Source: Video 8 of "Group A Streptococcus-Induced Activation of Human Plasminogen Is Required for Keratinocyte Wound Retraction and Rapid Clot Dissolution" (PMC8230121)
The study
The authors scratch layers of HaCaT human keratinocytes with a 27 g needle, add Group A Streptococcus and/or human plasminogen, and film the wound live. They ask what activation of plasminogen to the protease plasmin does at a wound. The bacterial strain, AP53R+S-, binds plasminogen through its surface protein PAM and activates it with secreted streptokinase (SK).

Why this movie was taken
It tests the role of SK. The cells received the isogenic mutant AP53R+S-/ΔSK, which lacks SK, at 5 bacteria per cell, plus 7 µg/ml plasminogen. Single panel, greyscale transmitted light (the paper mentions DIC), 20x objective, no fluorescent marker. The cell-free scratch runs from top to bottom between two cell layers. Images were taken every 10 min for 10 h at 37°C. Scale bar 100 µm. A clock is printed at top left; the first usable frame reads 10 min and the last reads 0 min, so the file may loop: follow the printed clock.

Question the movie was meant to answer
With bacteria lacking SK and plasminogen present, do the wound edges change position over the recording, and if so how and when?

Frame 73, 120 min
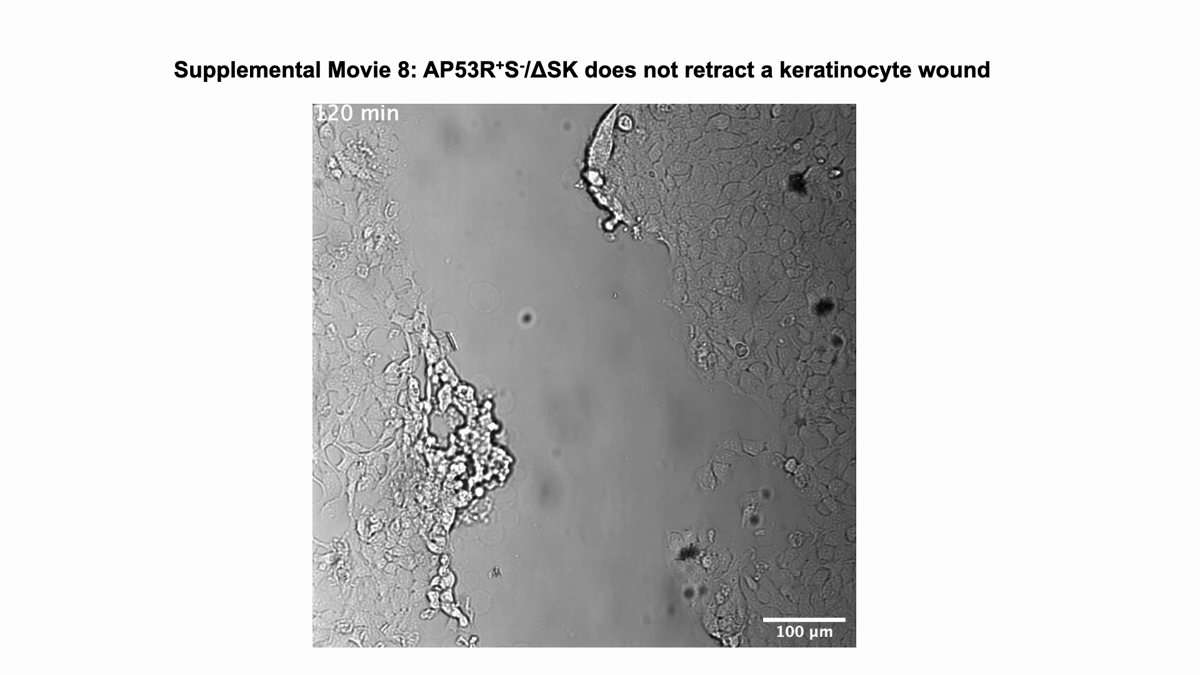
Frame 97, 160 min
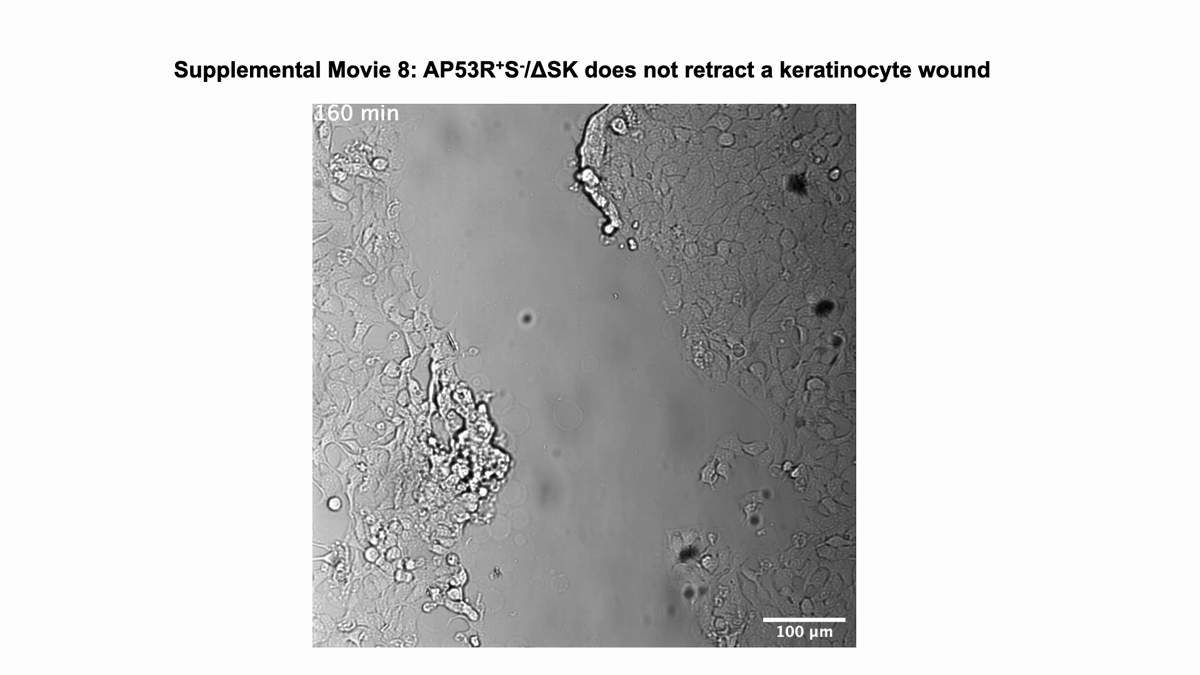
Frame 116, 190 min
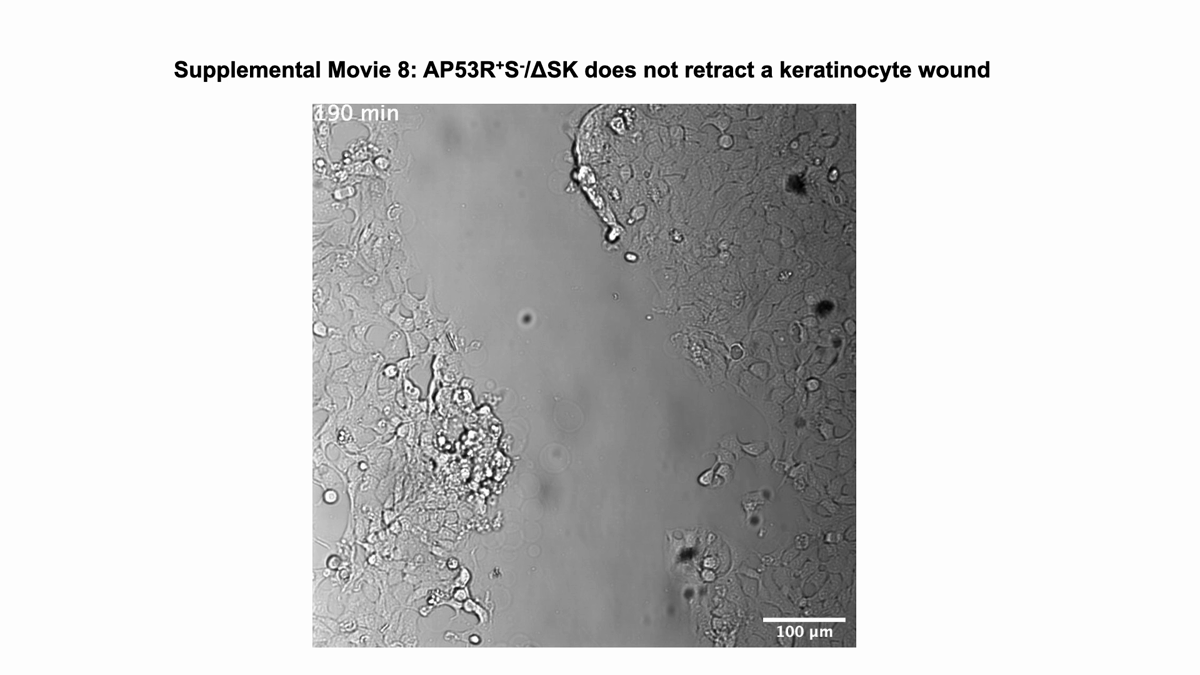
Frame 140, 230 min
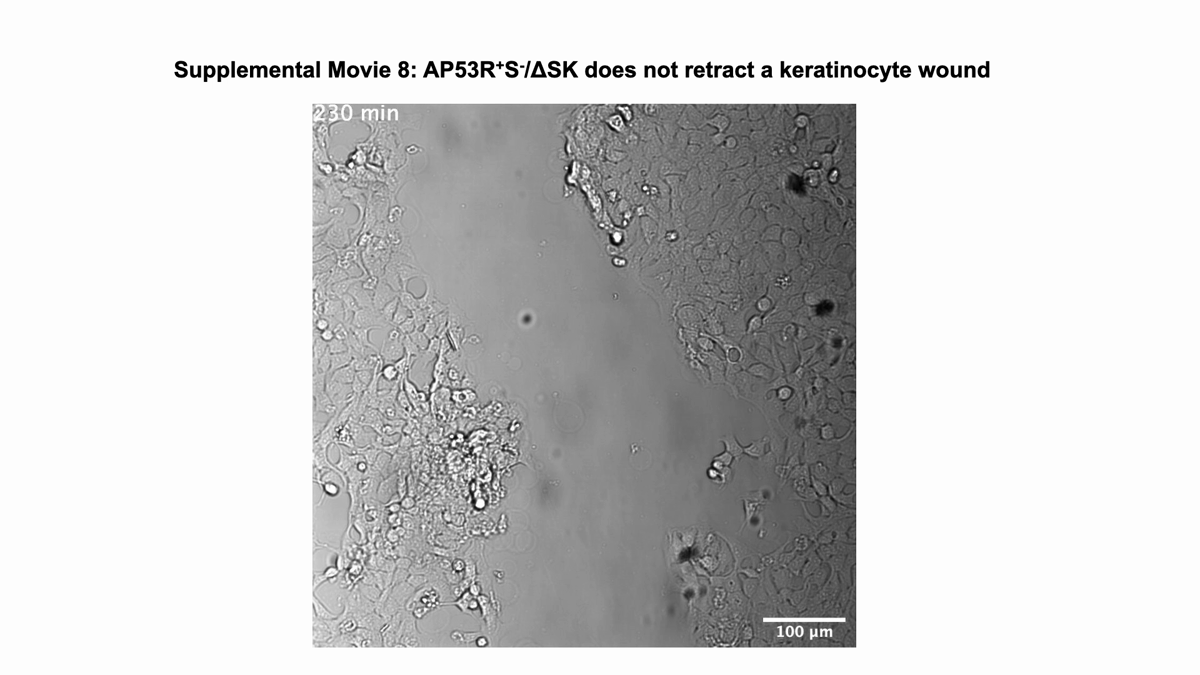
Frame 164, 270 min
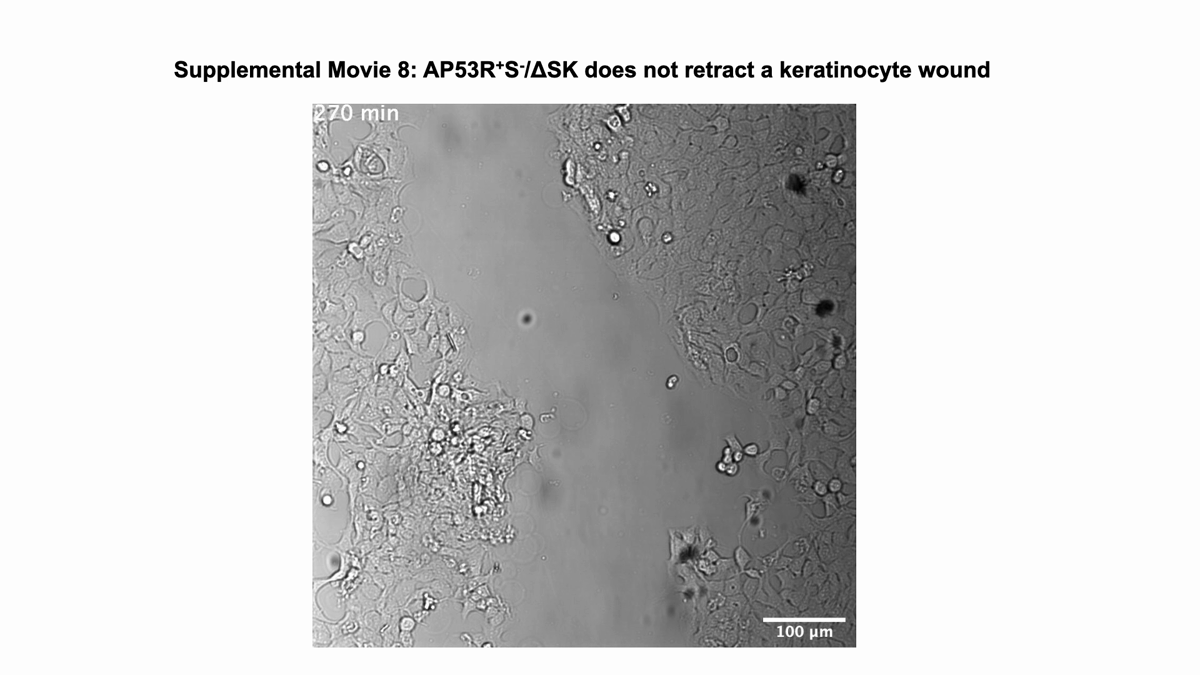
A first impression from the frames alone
Separate disturbed cell groups switch from compact to spreading in the same ~60 min window. Seen: between about 180 and 250 min the left heap loses most of its refractile, cord-like form, the folded right rim loses its hard refractile border, and the lower left strand flattens. Note 8 also records the right margin advancing fastest at 190-230 min. These groups lie on opposite sides of the gap and do not touch, and individual round cells stay refractile, so a focus change alone is a poor explanation. Inference: a shared cue or clock may trigger respreading, such as recovery from wounding stress, deposition of new matrix, a soluble factor, or low-level protease activity that loosens the cohesion of compacted cells. The notes treat these as separate events.

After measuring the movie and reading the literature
Heaped wound cells re-spread, but not in step
Clumped skin cells beside one scratch wound flatten and spread again, but only one of six measured groups was halfway through in the proposed one-hour window, so this movie gives no good evidence of a shared switch.

No formal synchrony test was possible: there are six groups in one wound, with no replicate and no height measure. What follows is a count and its limits.

A needle scratch leaves more than a clean gap. Here it left a large heap of rounded keratinocytes on the left, a rolled rim at upper right, and several strands and clusters. The first reader saw three of these flatten between about 180 and 250 min and proposed a shared cue.

The flattening is real. Fixed debris and a spot in the gap keep their contrast through the window and the flat sheet gains detail, so focus does not explain it. Close views show heap cells flattening, the outline pushing out protrusions and the upper fold unrolling.

The synchrony is not supported. Only 1 of 6 groups, the rim, reached half loss of strongly refractile area inside the window (230-240 min); the others did so at 30, 30, 30, 120 and 120 min, one of the early values being noisy. The heap had completed about three quarters of its loss before 180 min. The upper right margin advanced steadily, with no burst at 190-230.

Some measurements go the other way. The lower left strand loses 31-42% in the window. The heap outline turns from shrinking to spreading at about 160-180 min. Pixel by pixel, the heap median falls inside the window in 4 of 9 settings, and 18-28% of pixels drop there against 12% expected from an even spread. A partial overlap therefore remains, and a weak common influence is not excluded.

In the one heap, deeper parts flattened later (rho 0.53-0.63), though its sheet-side base finished later than its core box. Local re-spreading fits, but cause is untested, and size alone fails: the smaller rim is later than the heap. Aggregates on adhesive surfaces are known to feed a monolayer growing from their edge.

None of four other 10 h movies concentrates flattening in this window. With plasminogen alone, rims flatten at 30-80 min, the heap by about 180-220, and one clump never.

The paper shows the flattening in Supplementary Figure 1 without comment and plots about 60 µm of net closure; no timing appears in the passages read.

One side lead: a heap without plasminogen stays compact for 10 h (Movie 3), while heaps in Movies 4 and 8 flatten. With one wound per condition, exceptions in Movies 1 and 4, and the right control missing, it stays weak.

Verdict: real flattening, staggered timing, ordinary explanation likely.

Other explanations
1. Shared timed cue (matrix, soluble factor, stress recovery): about 0.12. For: fold and lower left strand overlap; heap outline turns at 160-180; heap pixel median inside the window in 4 of 9 settings. Against: half times spread over about 200 min; three of six groups were finished early; the heap's refractile loss was 75% done before 180 min. The tests named by the first reader (cycloheximide, urokinase inhibitor, medium change) cannot be run here. A permissive state present from the start is not excluded.

2. Focus or illumination artefact: about 0.02. Against: checks controls. It does affect 0 to 10 min.

3. Low-level host-made plasmin loosening the heaps: about 0.12 as a contributor, compatible with the best explanation. For: heaps flatten in Movies 4 and 8 (plasminogen) and not in Movie 3 (none). Against: one wound per condition; a clump in Movie 4 never flattens despite plasminogen; in Movie 1, with plasminogen and wild-type bacteria, a rolled mass still looks compact at 440 min, although its box value falls; plasmin retracts wounds in the paper. No movie lacks both plasminogen and bacteria.

4. Loss of dead or loose cells: a contributor, since floating round cells appear; outward advance of the heap outline with protrusions argues against it as the main process.

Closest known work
Nearest outside the source: PMC5691206 (opened, passages): aggregates on an adhesive substrate spread by a monolayer film expanding around them, fed by aggregate cells. Same: heap to monolayer over hours. Differs: sarcoma aggregates on fibronectin, no needle, no bacteria. What is left as new: only the description of staggered timings in one keratinocyte wound.

PMC8230121 (source, opened): stills show the flattening and Figure 5 shows net closure; no timing.

PMC3167843 (opened, passages): epithelial sheets retract over many cell diameters after cutting; scratch compared with damage-free wounds. Differs: no heaps or folded rims in the passages read.

PMC2486324 (opened, passages): plasmin raises keratinocyte migration, blocked by antiplasmin; relevant only to the plasminogen rival.

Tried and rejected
Low-threshold contrast area: rejected because spread cells also pass it. Movie 4 heap box: corrupted by early defocus and motion; images used. Gap outlines: fail after about 470 min. Lower right strand: noisy, later rises, so its 30 min half time is weak; without it the count is 1 of 5.

Pixel map for the rim: median 90 min, far from the box value of 230-240, because the rim moves out of its starting pixels; box totals preferred, but the disagreement shows that timings depend on the measure. Group size as the sole timer: rejected, since the rim is smaller than the heap but later. Movie 3 boxes: a check gave early half times on a small fall (2,468 to 2,018 px), not real flattening.

